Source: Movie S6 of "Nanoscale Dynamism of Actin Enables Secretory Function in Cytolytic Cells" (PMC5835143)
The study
The authors use live-cell super-resolution microscopy to examine filamentous actin at the immune synapse, the contact face that a natural killer (NK) cell forms on an activating surface, and ask how it relates to the release of lytic granules.

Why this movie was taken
It is a close look at the actin network of the synapse, in particular at small actin-rich foci within it. A human NK92 cell expressing the F-actin reporter LifeAct-mEmerald was spread on glass coated with anti-CD18 and anti-NKp30 antibodies (30 min in the movie legend, 20 min in the related figure legend) and imaged by TIRF-SIM, which shows only the part of the cell close to the glass. No drug treatment is mentioned. The grey scale is inverted: darker means more F-actin reporter. Three boxed regions on the cell are enlarged at the right, apparently in the same top-to-bottom order. One image every 5 s; printed clock 0 to 180 s. The scale bar is not defined for the movie; it is probably 5 µm, as in the related figure.

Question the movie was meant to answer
How do the actin-rich foci, and the actin around them, behave over about three minutes?

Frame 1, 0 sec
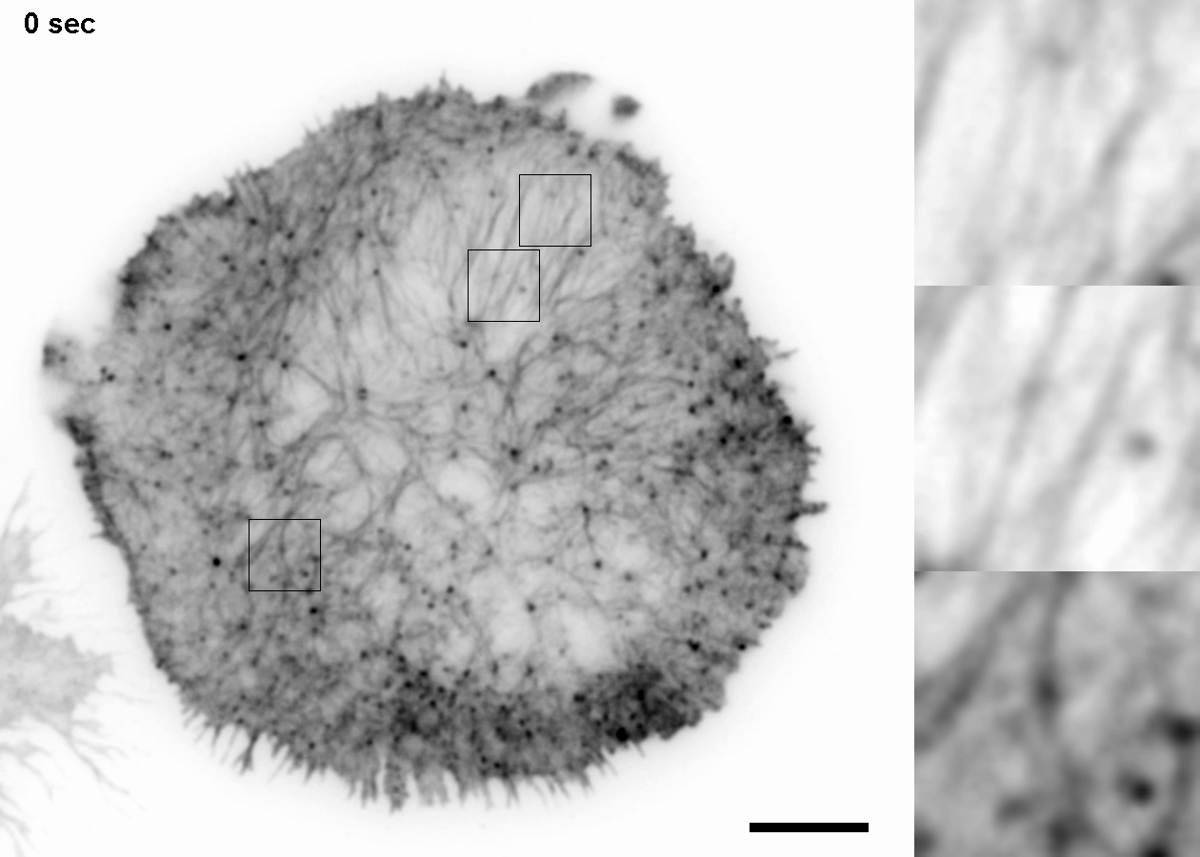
The NK cell has built a mature, well-spread immune synapse against a surface that mimics a target. Anti-CD18 engages its β2 integrins, such as LFA-1, for adhesion, while anti-NKp30 triggers an activating receptor. In NK cells generally, this signalling drives Arp2/3-branched actin assembly at the periphery, while myosin II and longer filaments shape the interior. Lytic granules must pass through gaps in this cortical mesh to be released.

LifeAct shows F-actin organised in zones. A dense outer band ends in short spikes and longer finger-like protrusions, while the interior has a looser mesh of bundles around actin-poor clearings, potential sites of granule access, though no granules are labelled. Compact foci stud the whole contact and are most crowded toward the periphery. Some sit on or where filaments meet, and others seem isolated, as in the middle enlargement. The upper two boxes sample sparse, roughly parallel bundles; the lowest samples a denser, focus-rich mesh.

The foci are probably sites of local branched actin polymerisation, perhaps at small adhesions or membrane deformations; LifeAct alone cannot distinguish these, and TIRF also favours actin nearest the glass. The movie will test whether foci persist or turn over, and whether they give rise to, or join, surrounding filaments.

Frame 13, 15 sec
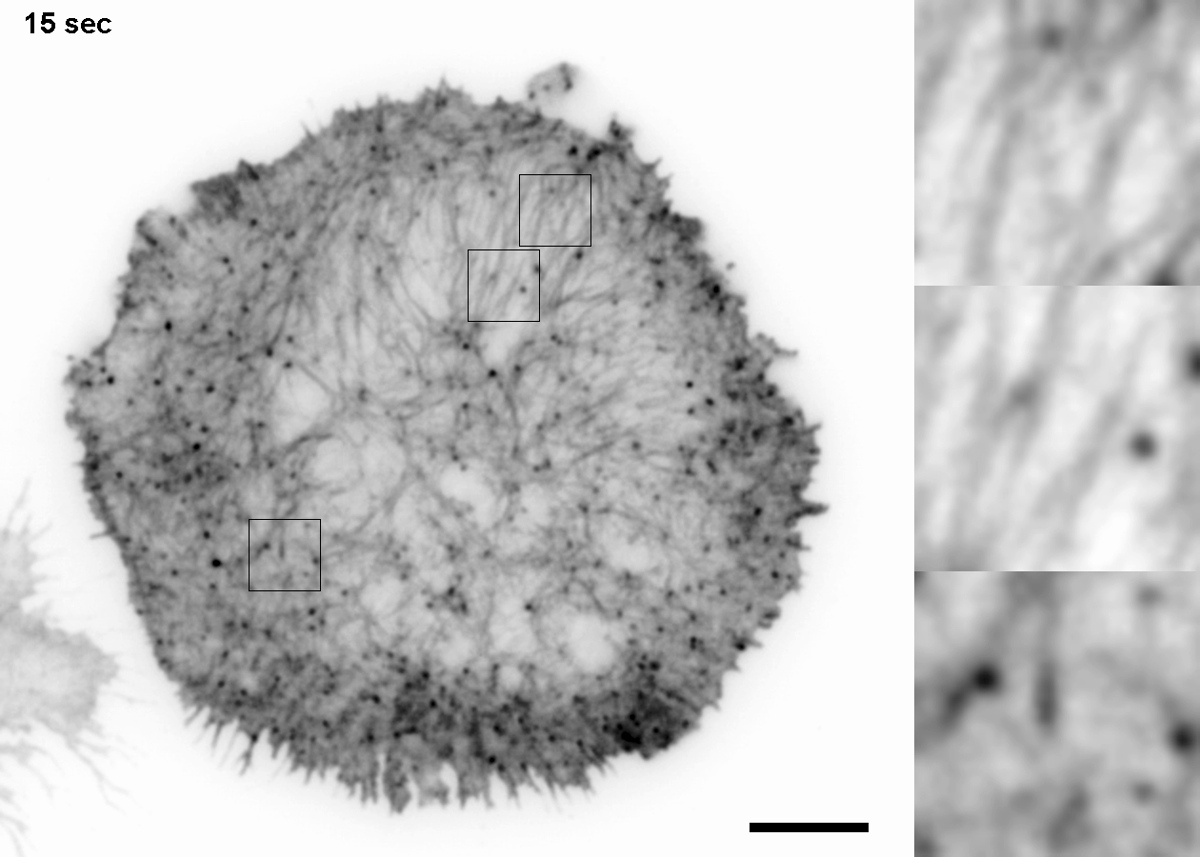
The synapse keeps its overall architecture while individual foci turn over within seconds, so the cortex is in active flux rather than a fixed scaffold. In the lowest enlargement, F-actin first thickens along an oblique bundle at 5 to 10 s, then a compact focus stands out at the bundle's inner end by 15 s. Nearby, a focus with a faint halo dims steadily to a trace, while another at the box edge persists. The isolated focus in the middle box stays in place and strengthens, and a second appears beside it.

Growth in place suggests local nucleation, probably by Arp2/3, with fading foci losing actin faster than they gain it. The focus on the bundle could instead be filaments gathered by myosin or a membrane fold nearing the glass; LifeAct cannot separate these.

Long interior bundles and most clearings outlast this turnover, although the mesh shifts around them. At the margin, small contact patches shrink or vanish as a ruffle-like patch of actin builds at the upper-left edge.

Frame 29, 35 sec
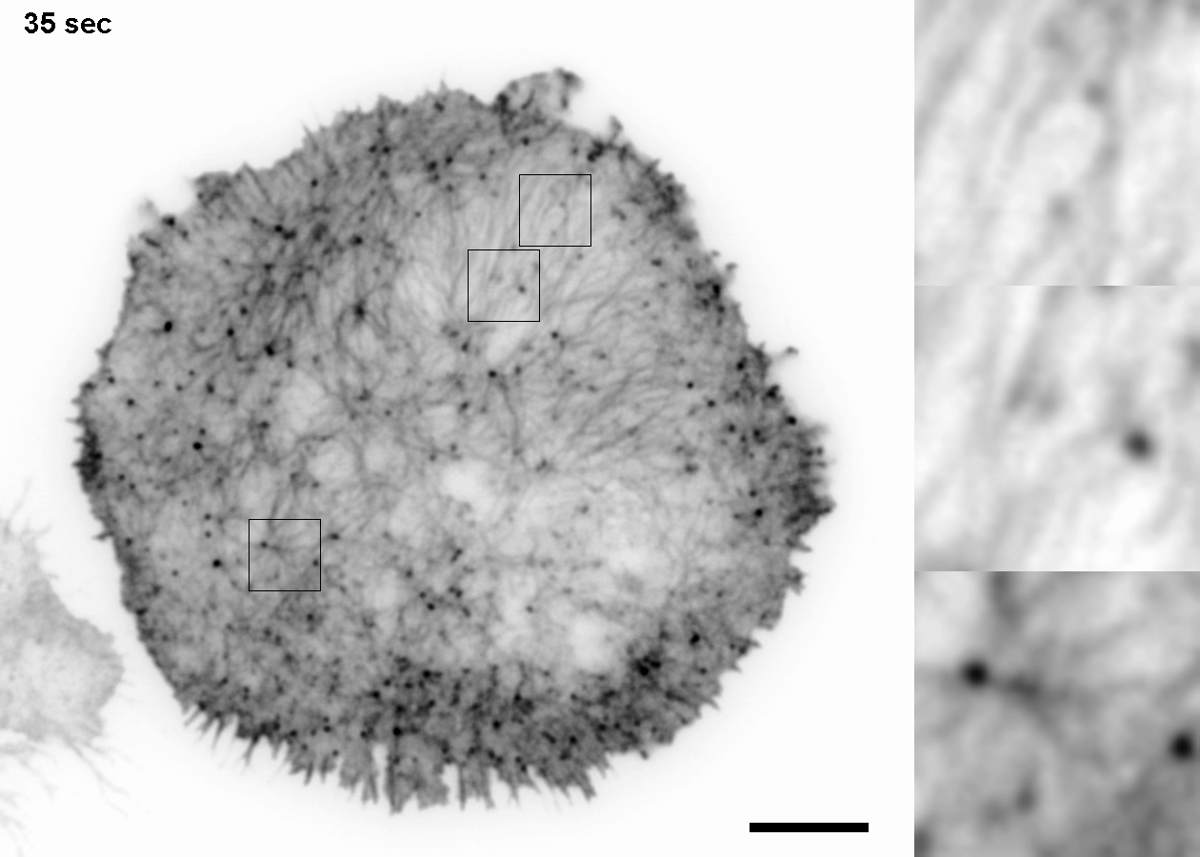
Actin around a persistent focus is being reorganised, which supports a link between foci and the filament mesh. In the lowest enlargement, the outward bundle fades while its focus remains; the focus then stretches into an arc at 25 s, gains an inward lobe at 30 s, and by 35 s is compact again, with an actin strand leading inward and fine filaments fanning out nearby. The focus may be nucleating filaments that are then bundled, or anchoring existing ones pulled past it by myosin or cortical flow; growing ends are not resolved here.

Lifetimes differ: the isolated middle focus persists with little movement while its neighbour dims. In the upper box, one focus fades as two others emerge among the bundles.

The wider mesh remodels region by region. The lower-right interior loses filaments and foci, its actin-poor area growing from about 15% to 44%, while clearings left of centre shrink and bundles thicken in the upper-left interior. Local disassembly in one place and assembly in another would explain this, though membrane lifting from the glass could add to it. The right margin advances slightly with new actin-rich spikes, probably from local polymerisation.

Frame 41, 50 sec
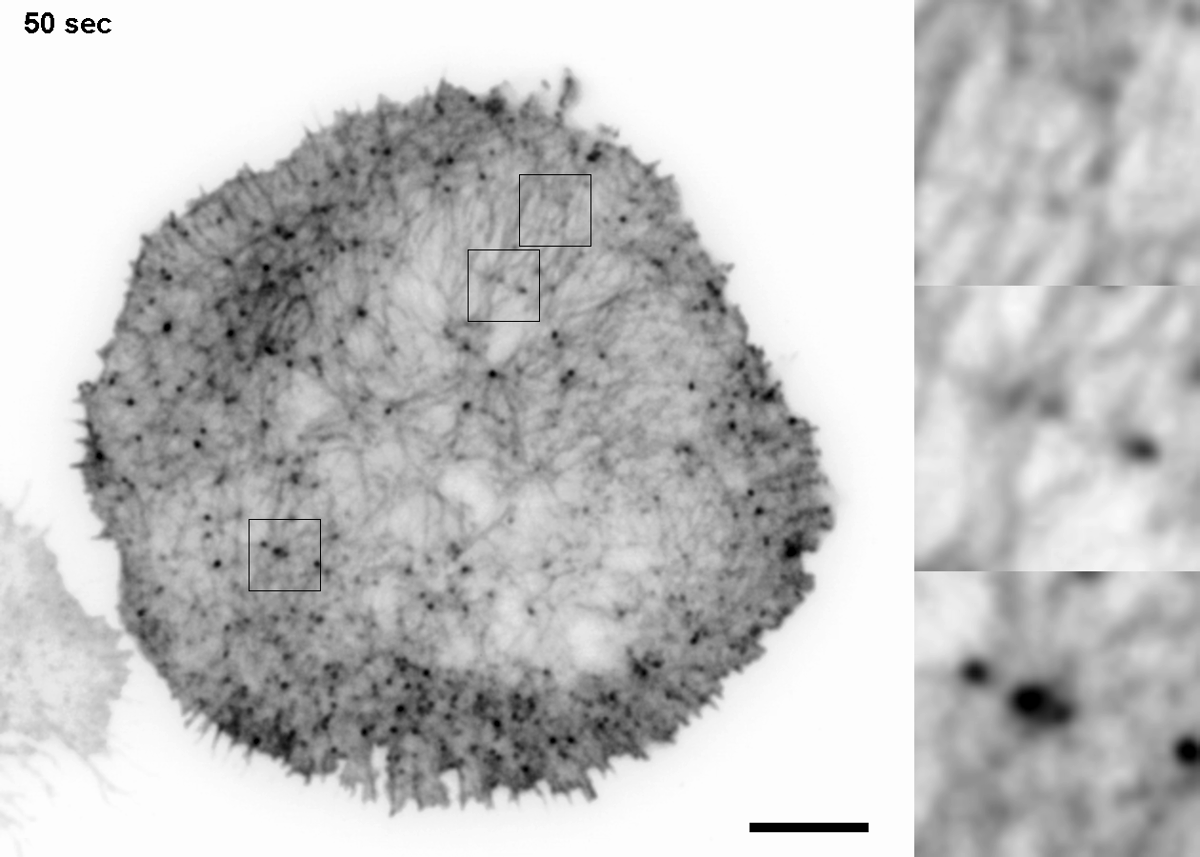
A new actin focus assembles on an existing filament strand within about 10 s, giving the clearest case so far of foci and mesh being coupled. In the lowest enlargement, the strand leading inward from the persistent focus develops a compact swelling by 40 s. It becomes the largest focus there by 45 s and is lobed by 50 s, while the strand and the fine filaments fanning from it fade and the older focus shrinks slightly. Branched nucleation, perhaps on the sides of those filaments, could build it; myosin could instead gather the strand into a clump. The fading filaments fit the second idea, but depolymerisation or movement out of the TIRF field would look similar.

The isolated middle focus elongates but stays in place, while its neighbours strengthen beside a bundle. In the upper box, one focus loses its compact outline in a denser, more cross-linked mesh, although actin remains enriched at its site.

Elsewhere, bundles condense further in the upper-left interior, and filaments radiate from a central focus. The lower-right interior is emptiest at 40 s and then starts to refill. The ruffle at the upper margin largely withdraws, so edge contact is also being renegotiated.

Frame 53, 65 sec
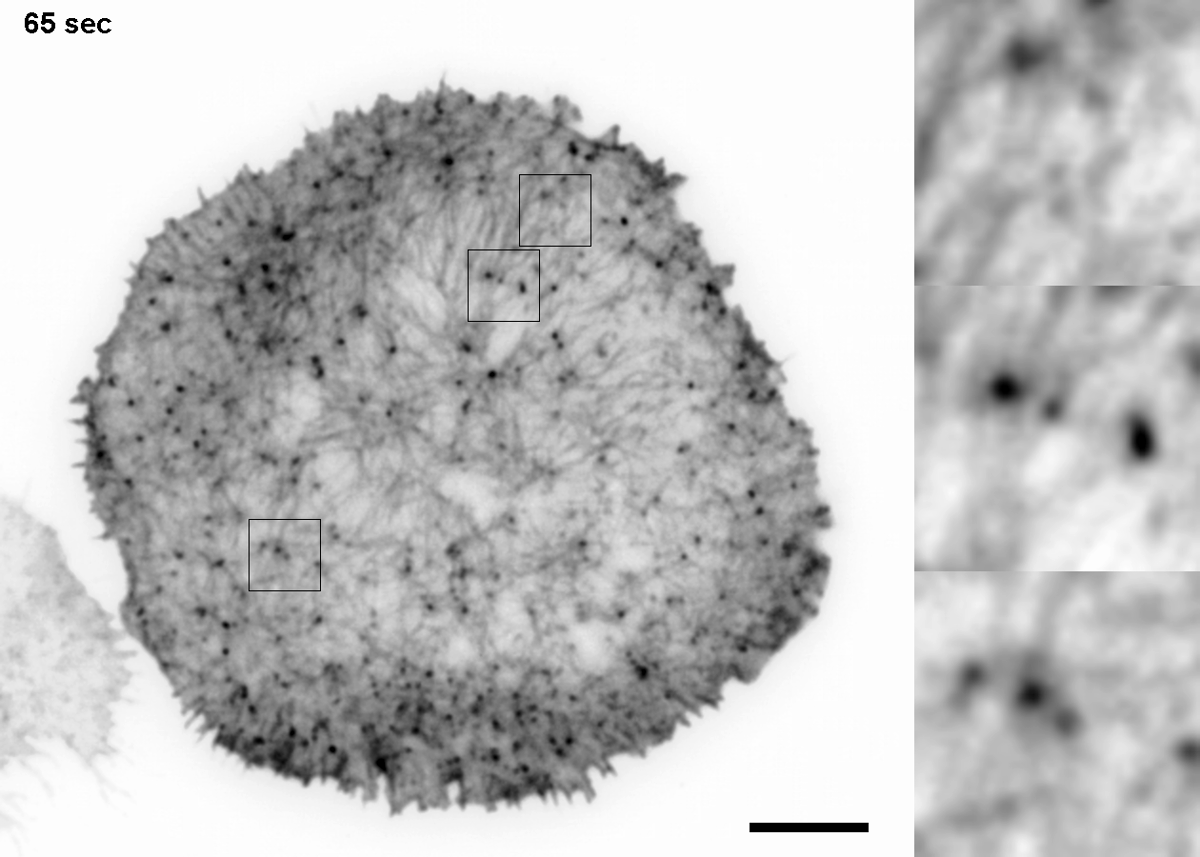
The synapse is building and dismantling foci at the same time, so turnover is controlled locally. In the lowest enlargement, the focus that grew on the strand separates into two unequal parts by 55 s, then both lose actin. Its neighbours have also dimmed by 65 s, while strands still run into the largest one. This focus has thus gone from assembly to decline in about 25 s, probably as nucleation slows and severing or debranching takes over, though lifting from the glass could contribute.

Meanwhile, the isolated middle focus gains actin and abruptly elongates at 65 s, and a diffuse patch beside it condenses into a compact focus as another weakens. A similar condensation occurs in the upper box. These opposite changes argue against bleaching and suggest bursts of Arp2/3 nucleation, or gathering of nearby filaments.

The lower-right interior refills with fine filaments and foci, its actin-poor area falling from about 40% to 25% by 60 s, so its opening was temporary; clearings left of centre meanwhile widen. The thick upper-left bundles loosen into a finer, focus-studded mesh, so they too are transient. At the margin, the lower cleft fills in and the upper-right edge gains actin-rich spikes.

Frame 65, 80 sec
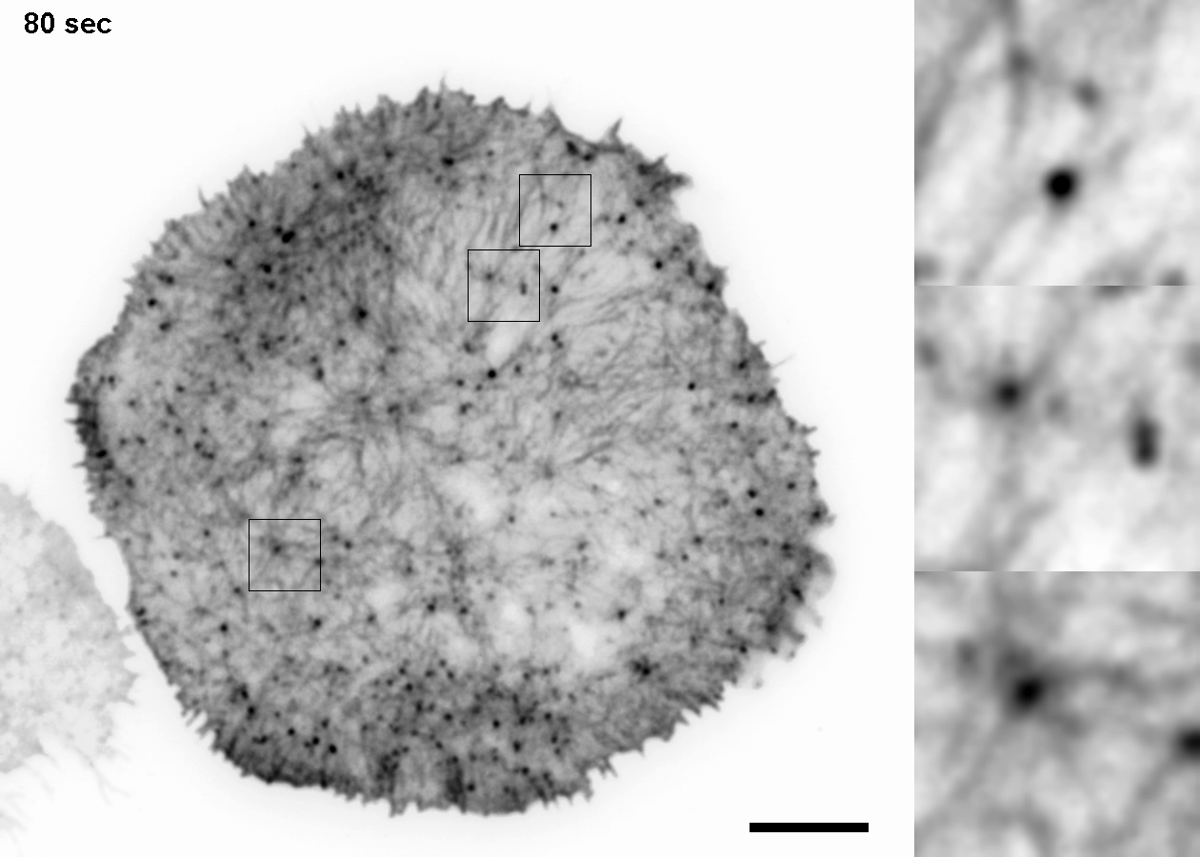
The synapse now shows foci acting as hubs of filament networks. In the lowest enlargement, the surviving focus that had been dimming regains actin and becomes the centre of a small aster, with strands radiating outward by 75 s and the core denser at 80 s. In the middle box, the left-hand focus loses actin as filaments become visible around it. This fits Arp2/3-nucleated actin elongating outward, perhaps with formin help, but pre-existing filaments captured or drawn in by myosin would look similar.

Not every focus forms this way. In the upper box, a focus goes from faint at 70 s to compact and intense at 75 s, in a sparse area beside bundles with no obvious strand condensing into it, which favours local nucleation there. The elongated middle focus dims and becomes two-lobed without forming an aster.

The lower-right interior empties a second time, from about 27% to 40% actin-poor, while clearings left of centre close again, so the two regions alternate. At the margin, the lower-right edge extends a thin, spiky sheet and the left edge bulges outward, while actin thickens again in the upper-left band, so spreading continues locally.

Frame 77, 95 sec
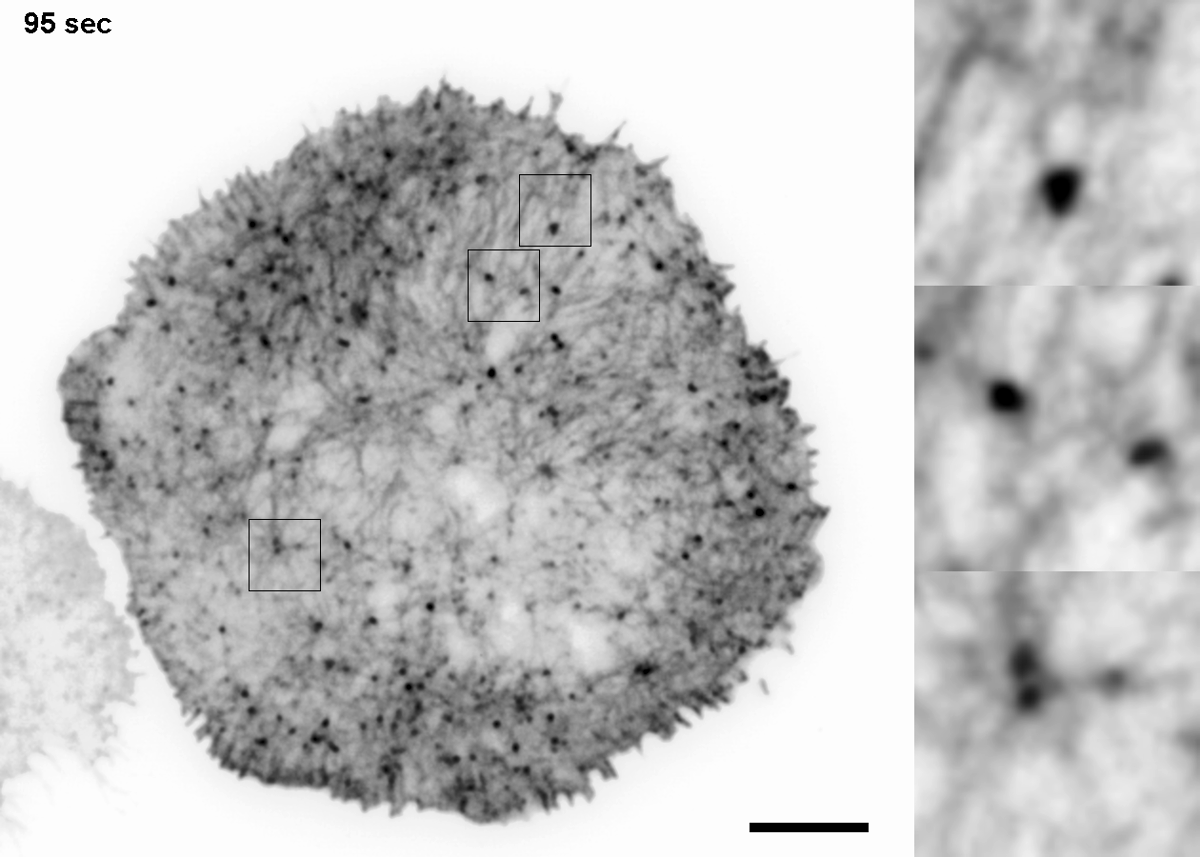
The foci switch reversibly between compact and filament-linked forms, so an aster seems to be a transient state and not the end of a focus. In the middle box, the left-hand focus that had dimmed among filaments regains actin by 85 s and stays compact and intense as those filaments become less distinct. Renewed local nucleation could do this, as could filaments collapsing into the core. Its two-lobed neighbour shortens and reorients from 85 to 95 s, probably by adding actin on one side while losing it on another.

In the lowest enlargement, the aster's core gains a second lobe and a side strand with its own swelling by 90 s. By 95 s two foci stand apart, most radial strands have faded and the side strand is thinning. Fission or adjacent nucleation would look alike. The upper focus, by contrast, enlarges while its neighbours fade.

At the margin, the upper-right projection and lower-right sheet withdraw, while the left bulge extends and actin thickens along the right edge.

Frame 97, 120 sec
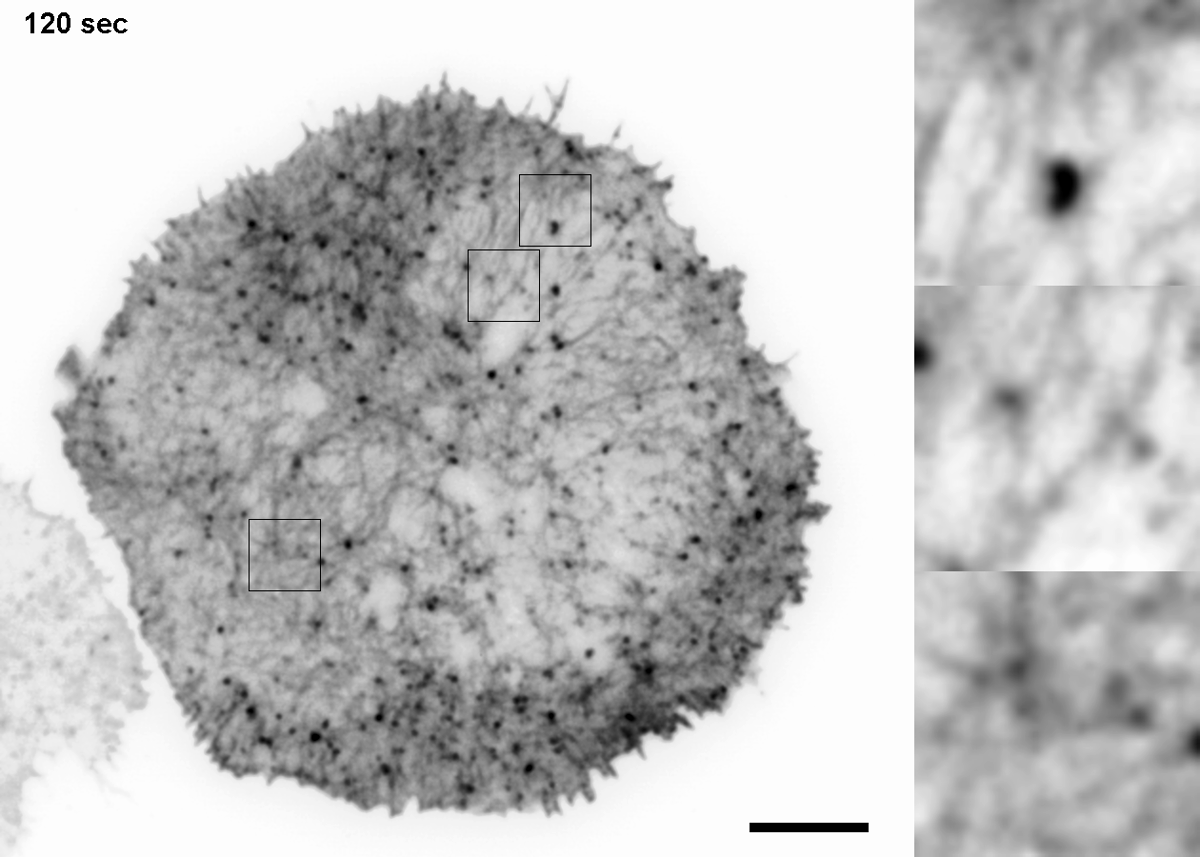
The synapse is now dismantling several foci while the filaments linked to them remain, so the two seem to turn over separately. In the lowest enlargement, the paired foci fade one after the other, the lower from about 105 s and the upper by 115 s. The strand joined to them is still visible at 115 s, which argues against this patch simply lifting out of the TIRF field. The foci fade in place, suggesting that severing or debranching outpaces nucleation, though their filaments could also be released into the mesh.

In the middle box, the right-hand focus breaks into diffuse actin by 105 s, while the left one dims gradually to 120 s. The upper focus instead persists, passing from triangular to oval to notched, probably through uneven assembly around its rim. Foci also strengthen at the edges of the lower two boxes, so bleaching is not the explanation.

At the margin, the left bulge folds back and retracts, while actin thickens at the lower right. The lower-right interior fills with filaments and foci until 110 s, then starts to open again by 120 s. Earlier fillings near 15 and 60 s make this a roughly 50 s rhythm, which would make any granule access there intermittent.

